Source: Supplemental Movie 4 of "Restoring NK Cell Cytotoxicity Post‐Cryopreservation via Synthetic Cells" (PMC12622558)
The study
The authors culture primary human natural killer (NK) cells alone or together with activated T cells, then compare the behaviour and killing function of the NK cells in 2D and in 3D collagen.

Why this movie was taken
It is part of the description of NK cells in a 3D environment. Left panel, labelled NK: NK cells cultured alone for three days. Right panel, labelled NK+CD4: NK cells co-cultured for 24 h, from day 2 after isolation, with CD4+ T cells from the same donor that had been stimulated with anti-CD3/anti-CD28 beads. NK cells were loaded with the dye CFSE (green) on day 1; the T cells were not given this dye. Cells were embedded in 2 mg/mL collagen and imaged by light-sheet microscopy (20x objective; 201 slices, 1 µm apart) every 30 s for 60 min at 37 °C. Each panel is a 3D view inside a bounding box. Coloured lines are cell tracks made in Imaris; their colour code is not stated. No clock or readable scale bar is printed.

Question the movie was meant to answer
How do NK cells from the two culture conditions behave in 3D collagen over time?

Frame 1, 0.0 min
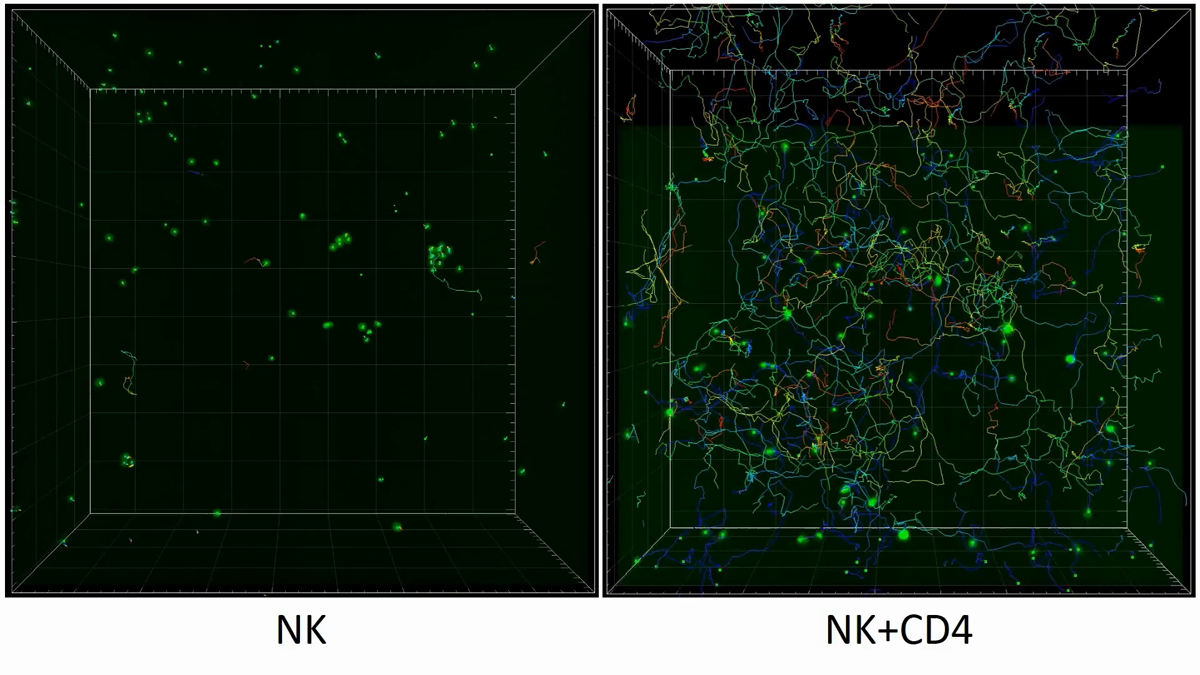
Human NK cells patrol tissue by crawling, because they must touch a target before releasing perforin and granzymes onto it. In collagen, lymphocytes generally move in an amoeboid way: actin pushes the front forward, myosin contraction squeezes the nucleus through pores, and little adhesion or matrix digestion is needed. Bead-stimulated CD4+ T cells secrete IL-2 and other signals known to activate NK cells, so the experiment asks whether a day with such helpers changes how NK cells search a 3D matrix. Only NK cells carry CFSE; any T cells carried into the gel would be unseen.

At the start, NK cells cultured alone sit as small, round bodies, many single but some grouped, including one cluster of about a dozen. The co-cultured NK cells are spread through the gel, and some bodies look larger, which could mean activated, enlarged cells, tight clumps or simply brighter display.

The tracks are already drawn, so they probably summarise movement still to come. They are few and mostly short for NK cells alone, but dense, long and winding after co-culture, predicting a much more motile, exploratory population. No movement has yet been seen, and the tracks cannot say which T-cell signal is responsible.

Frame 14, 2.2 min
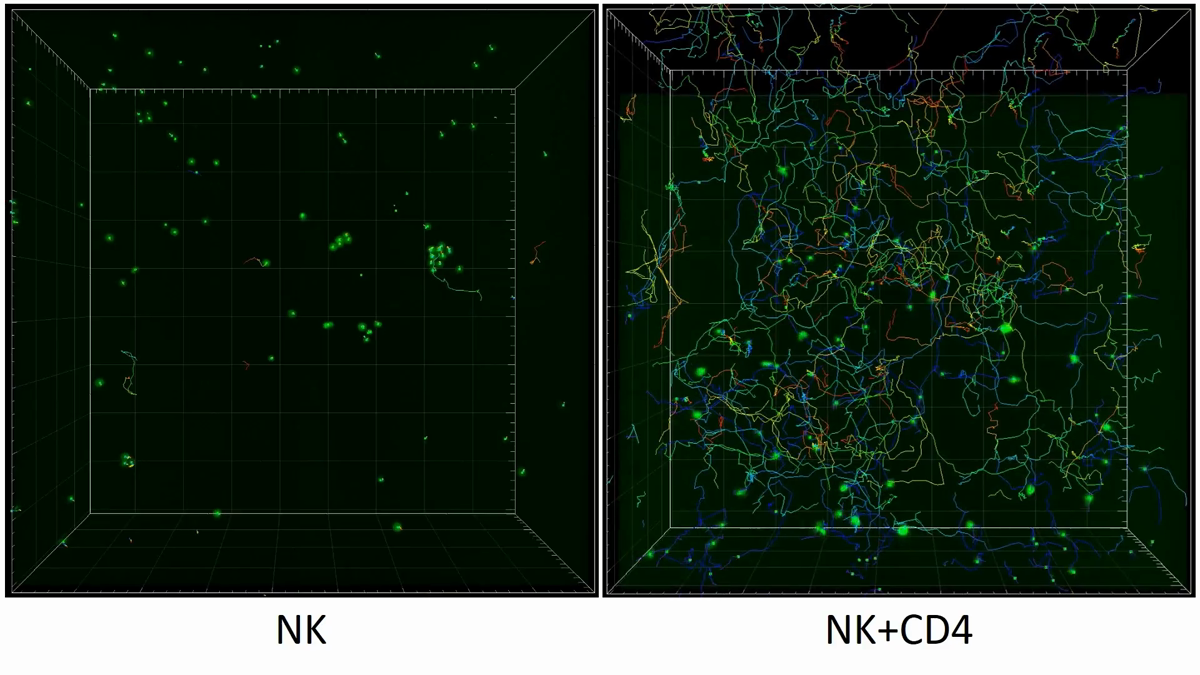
Most of the co-cultured NK cells are already crawling through the collagen, which fits the prediction from their tracks. Roughly six in ten of the cells that can be followed shift by a body width or more within two minutes, the fastest by two to three, in different directions, while neighbours barely move. The shifting edge of the imaged volume looks like drift correction, but drift alone cannot send neighbours different ways. If these bodies are about 10 µm across, the fast movers travel at roughly 10 µm/min, in the range known for amoeboid lymphocytes. That pace favours cells squeezing through existing pores by actin protrusion and myosin contraction over slow matrix digestion, though neither is resolved here.

NK cells cultured alone stay essentially in place, and their clusters keep the same arrangement. They are probably unpolarised, with too little activation to sustain a leading edge; poor health or cell-to-cell adhesion could also hold them. The co-culture is therefore mixed: T-cell help seems to mobilise many NK cells, but not all of them at once.

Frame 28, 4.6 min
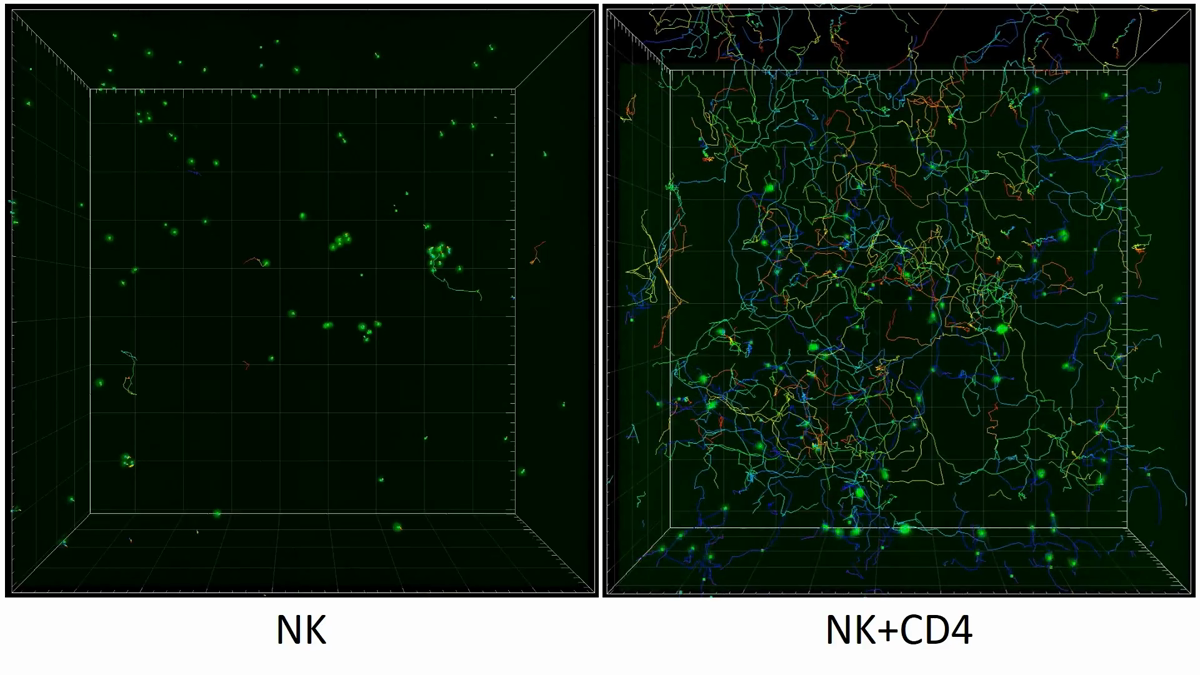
The co-cultured NK cells keep crawling, and each now shows its own rhythm of moving, turning and waiting. One cell in the upper part of the gel moves about a body width, then veers sideways. Another stays put for the first minute, then sets off, while a bright body near the centre hardly moves. Movers cover roughly one to two body widths, much as before, though movement in depth is underestimated. Such stop-and-go is typical of amoeboid lymphocytes: the actin-rich front probably stalls at tight pores or loses polarity, then re-forms along an easier path. Different headings argue against one shared chemotactic gradient and fit local searching.

A large body that appears abruptly on one side probably entered the imaged depth. Several cells near the top were revealed by the shifting volume edge, so neither shows growth or recruitment.

NK cells cultured alone keep their positions and clusters, so their immobility is sustained so far, but its cause remains unresolved.

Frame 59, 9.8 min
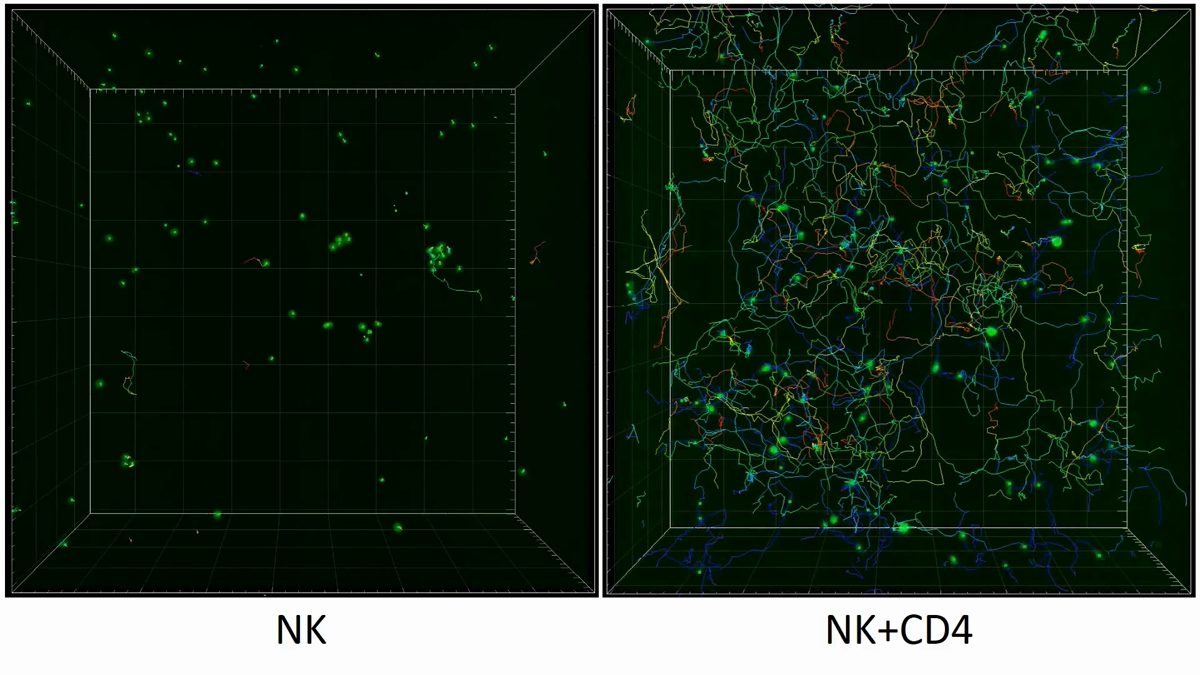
The most active co-cultured NK cells now sustain their crawling for minutes, so these are real journeys and not brief wobbling. One cell in the lower half advances five to six body widths in five minutes, close to the earlier pace. Another heads sideways for about two and a half minutes and then almost stops, while a neighbour moves down toward it without touching. Slowing like this could mean a tight pore, lost polarity or contact with an unlabelled T cell.

The bright central body I called nearly still shifts about one body width, while another bright body lower down hardly moves. The difference does not show active creeping: all the slow bodies drift gently toward the middle of the panel, more the further out they lie, which suggests a slow shared movement of the gel or change in depth. Against that background, NK cells range from essentially anchored or unpolarised to fast. Beside a third bright body, a smaller one becomes separately visible, perhaps as a touching pair parts. Cells newly seen at the top were uncovered by the image edge.

NK cells cultured alone remain fixed after ten minutes, apart from one very small tracked body that shifts about a body width and is lost from view. They still hold CFSE, which argues against widespread lysis but does not prove good health.

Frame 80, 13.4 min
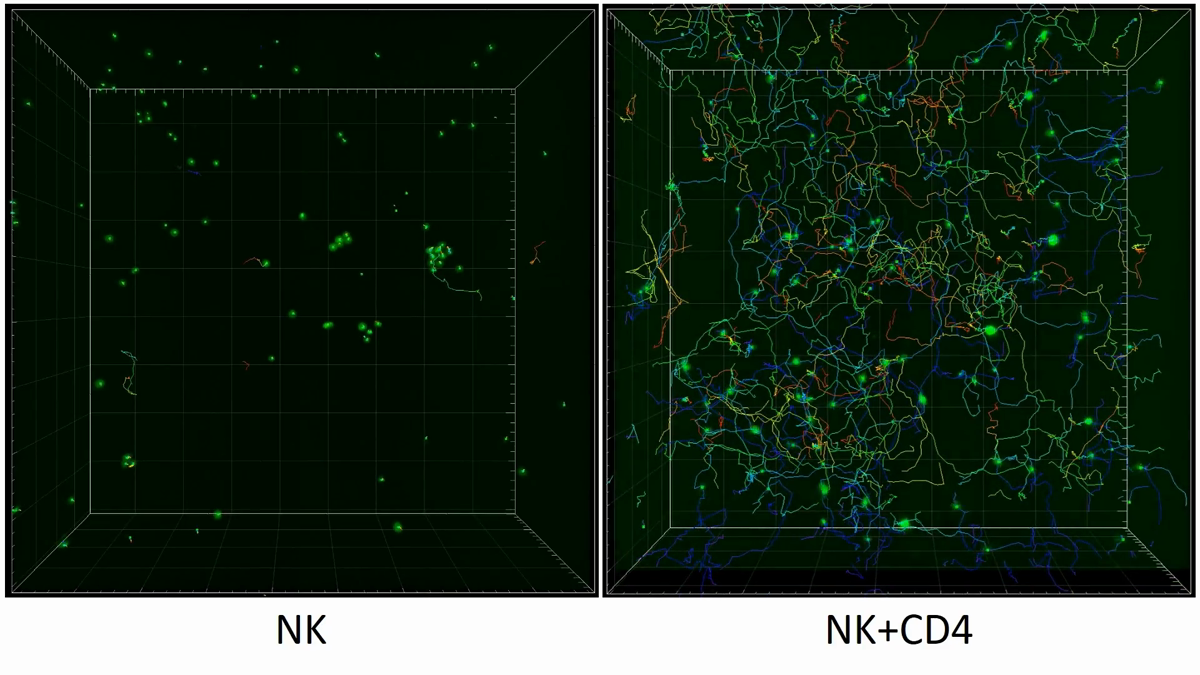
Polarised crawling is now visible in the co-cultured NK cells' shape. The cell below and left of the bright central body stretches along its direction of travel, goes diagonally for about two minutes, then turns and continues straight down, roughly three body lengths in all. Turning its long axis with its path fits an actin-driven front re-forming along a more passable pore, with myosin drawing the rear after it, though neither is labelled. Its neighbour waits more than a minute before inching off the other way.

Two NK cells lower in the gel start almost touching: one leaves promptly, the other lingers, then departs in the opposite direction. If they truly touched, rather than overlapping in depth, NK-NK contact here is brief and releasable.

The bright central body hardly moves, so it behaves as an anchored cell or clump rather than a slow crawler. Cells missing along the bottom were cut off by the shifting image edge, not killed.

NK cells cultured alone remain fixed, their clusters unchanged.

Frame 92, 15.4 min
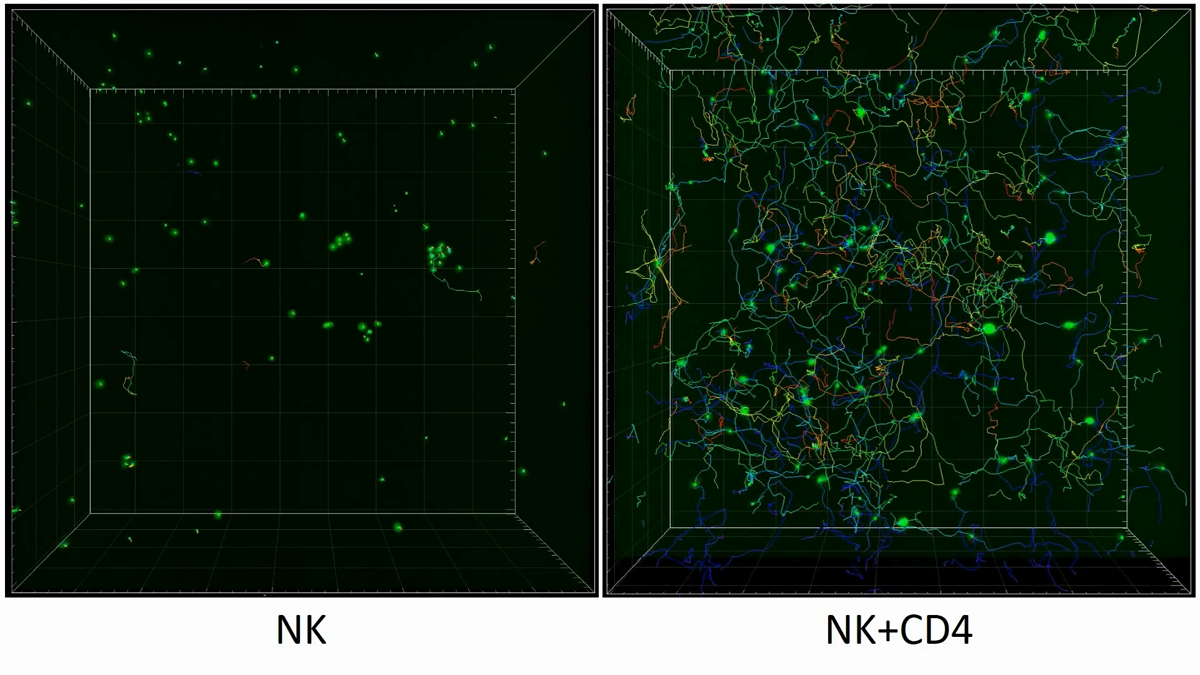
The moving NK cells from co-culture keep repolarising to steer through the collagen. The elongated cell below and left of the bright central body carries on downward for about a minute, then turns toward its left and stretches that way. To the right of the central body, a rounded NK cell crawls about two body widths leftward and lengthens along its path only near the end. This fits cortical actin and myosin rebuilding a front and rear at each change of heading, though neither is labelled.

Two NK cells close together left of centre separate: one moves steadily off to the right by about two body widths, while the other shifts upward by about one. This again suggests that any contact is releasable.

The largest, roundest bodies, including the central one, barely move. They may be clumps or unpolarised or unhealthy cells, so large size alone does not show productive activation.

NK cells cultured alone show no visible displacement, and their clusters hold together. Their lack of migration therefore persists beyond 15 minutes, longer than the pauses followed in the co-cultured crawlers.

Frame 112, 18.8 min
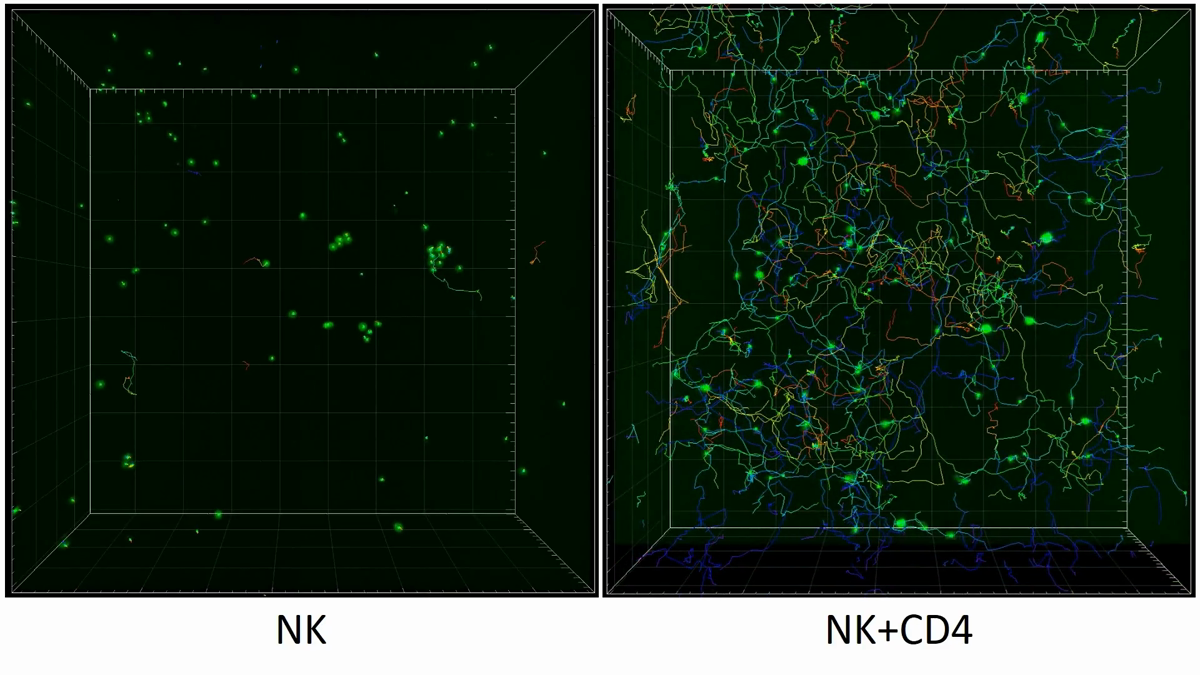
Co-cultured NK cells keep up directional migration, and once polarised they can hold a course at full pace. The elongated cell below and left of the central body continues leftward by almost four body widths in three and a half minutes, close to the speed of the early fast crawlers, so its turn cost it little. The cell to the right of the central body now travels between four and five body widths toward it, faster than before but still without contact. Slow starts can therefore become rapid travel, probably once a contractile rear and a stable actin front are established.

Left of centre, two NK cells move downward and end up side by side. They may share an easier route through the collagen, though chance or an unseen cue is possible; other crawlers head elsewhere, so drift is unlikely. Higher up, an NK cell that was already crawling as a small, faint body turns bright abruptly while still moving up and left by three or four body widths, probably because it also moves in depth.

The large central body stays nearly fixed. NK cells cultured alone still show no clear migration, so the contrast holds at almost 19 minutes.

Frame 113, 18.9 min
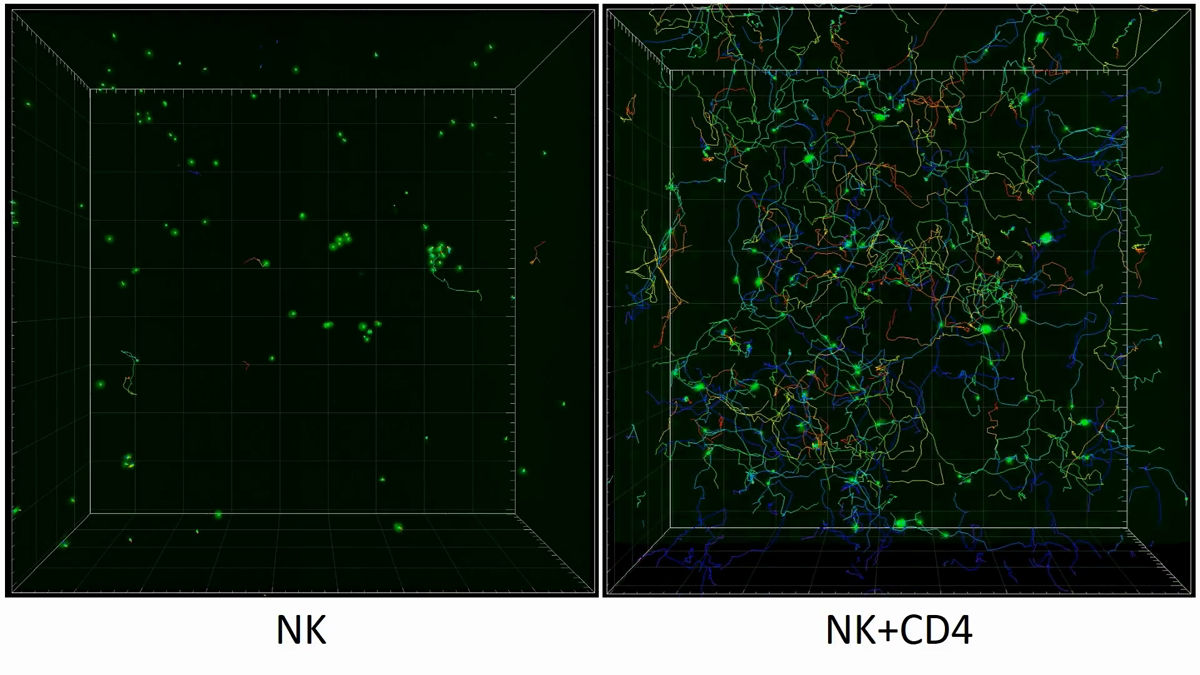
Co-cultured NK cells take another short migratory step. The cell to the right of the central body advances by most of a body width, still without contact, and changes from elongated along its path to taller across it. This may be an early turn, with actin protrusion shifting sideways, or a brief squeeze at a pore; one step cannot tell which. Smaller NK cells nearby make comparable or smaller moves in different directions, and the pair left of centre edges down together. The central body and the bright one above and to its right stay put, so drift does not explain the movers.

The labels differ by only about 0.1 min, but such displacement fits one 30-second acquisition, giving roughly 10–15 µm/min for a 10 µm cell. The literal interval would imply implausibly fast crawling.

NK cells cultured alone do not visibly migrate, and their clusters stay intact.

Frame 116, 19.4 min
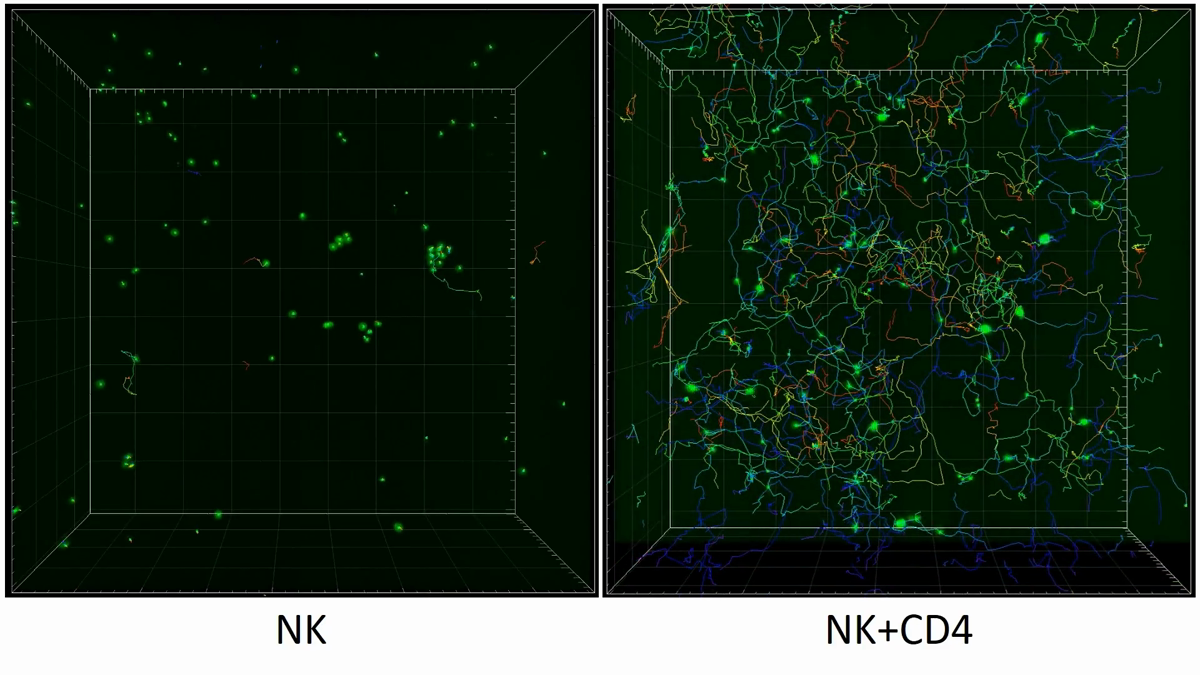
The co-cultured NK cell to the right of the central body is probably turning. It had become taller across its path, and it now shifts about half a body width, mainly upward, so it no longer closes on the central body. This favours actin protrusion re-forming on a new side over a squeeze at one pore, and weakens any idea that the central body attracts it.

Lower left of the central body, a previously stretched NK cell shifts slightly left and becomes compact. Its myosin-rich rear may have caught up with the front, although turning in depth could look similar. The whole panel's background brightens, so its stronger signal does not mean CFSE gain. Smaller NK cells step in differing directions, while the central body and the bright one above and to its right hardly move.

Among NK cells cultured alone, one cell comes into view near the left side, at the end of a drawn track, probably by entering the imaged depth. The others show no clear migration, and their clusters hold together.

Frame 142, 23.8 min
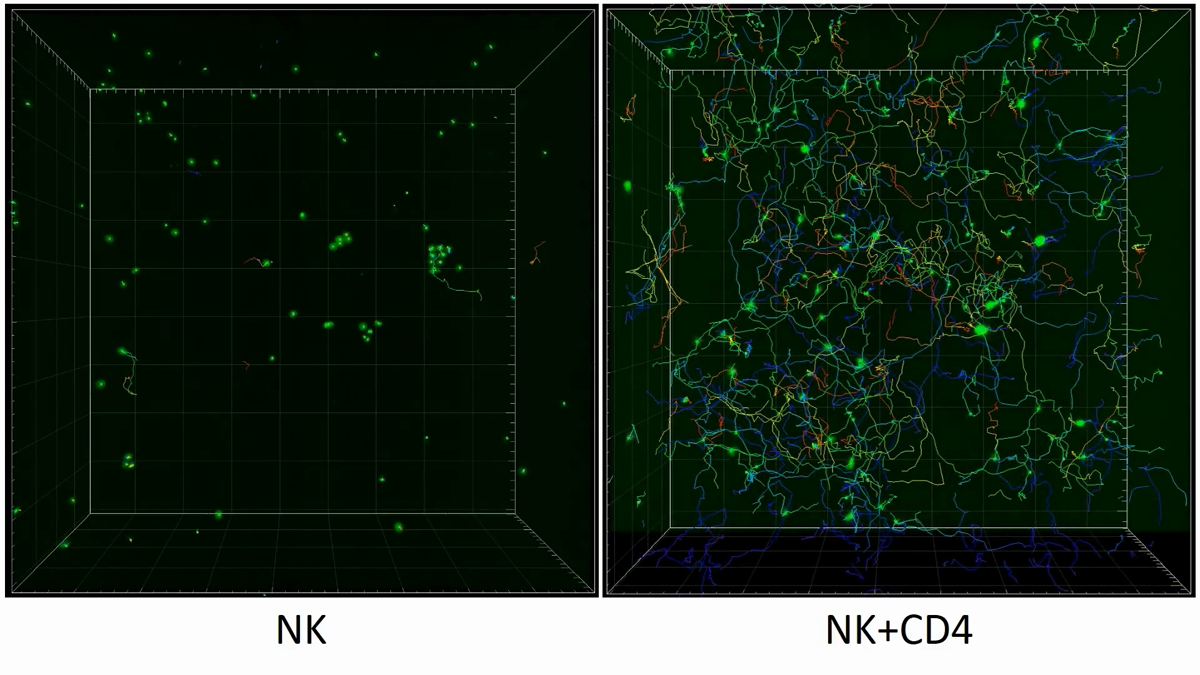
Close approach between co-cultured NK cells now looks more likely. The cell to the right of the central body first moves up and across, then curves back, stretches, and ends almost against it. This weakens my last note's argument against attraction, although chance meeting or overlap in depth remains possible. Such repeated turning probably reflects the actin-rich front re-forming, and it could let an NK cell search a small neighbourhood repeatedly.

Lower right, an elongated NK cell crawls up and rightward by about three body widths over about four minutes, slower than the early fast movers but persistent. The central body and the bright one above and to its right stay nearly fixed. The large body at the bottom disappears at the shifting image edge, so its loss does not show death.

Among NK cells cultured alone, the newly visible one near the left side crawls up and left by one and a half to two body widths along its track, steadily and not in one step. In the largest cluster, one cell slides past its neighbours toward the lower edge. The remaining cells and clusters stay put. Culture alone therefore probably makes migration rare without abolishing it.

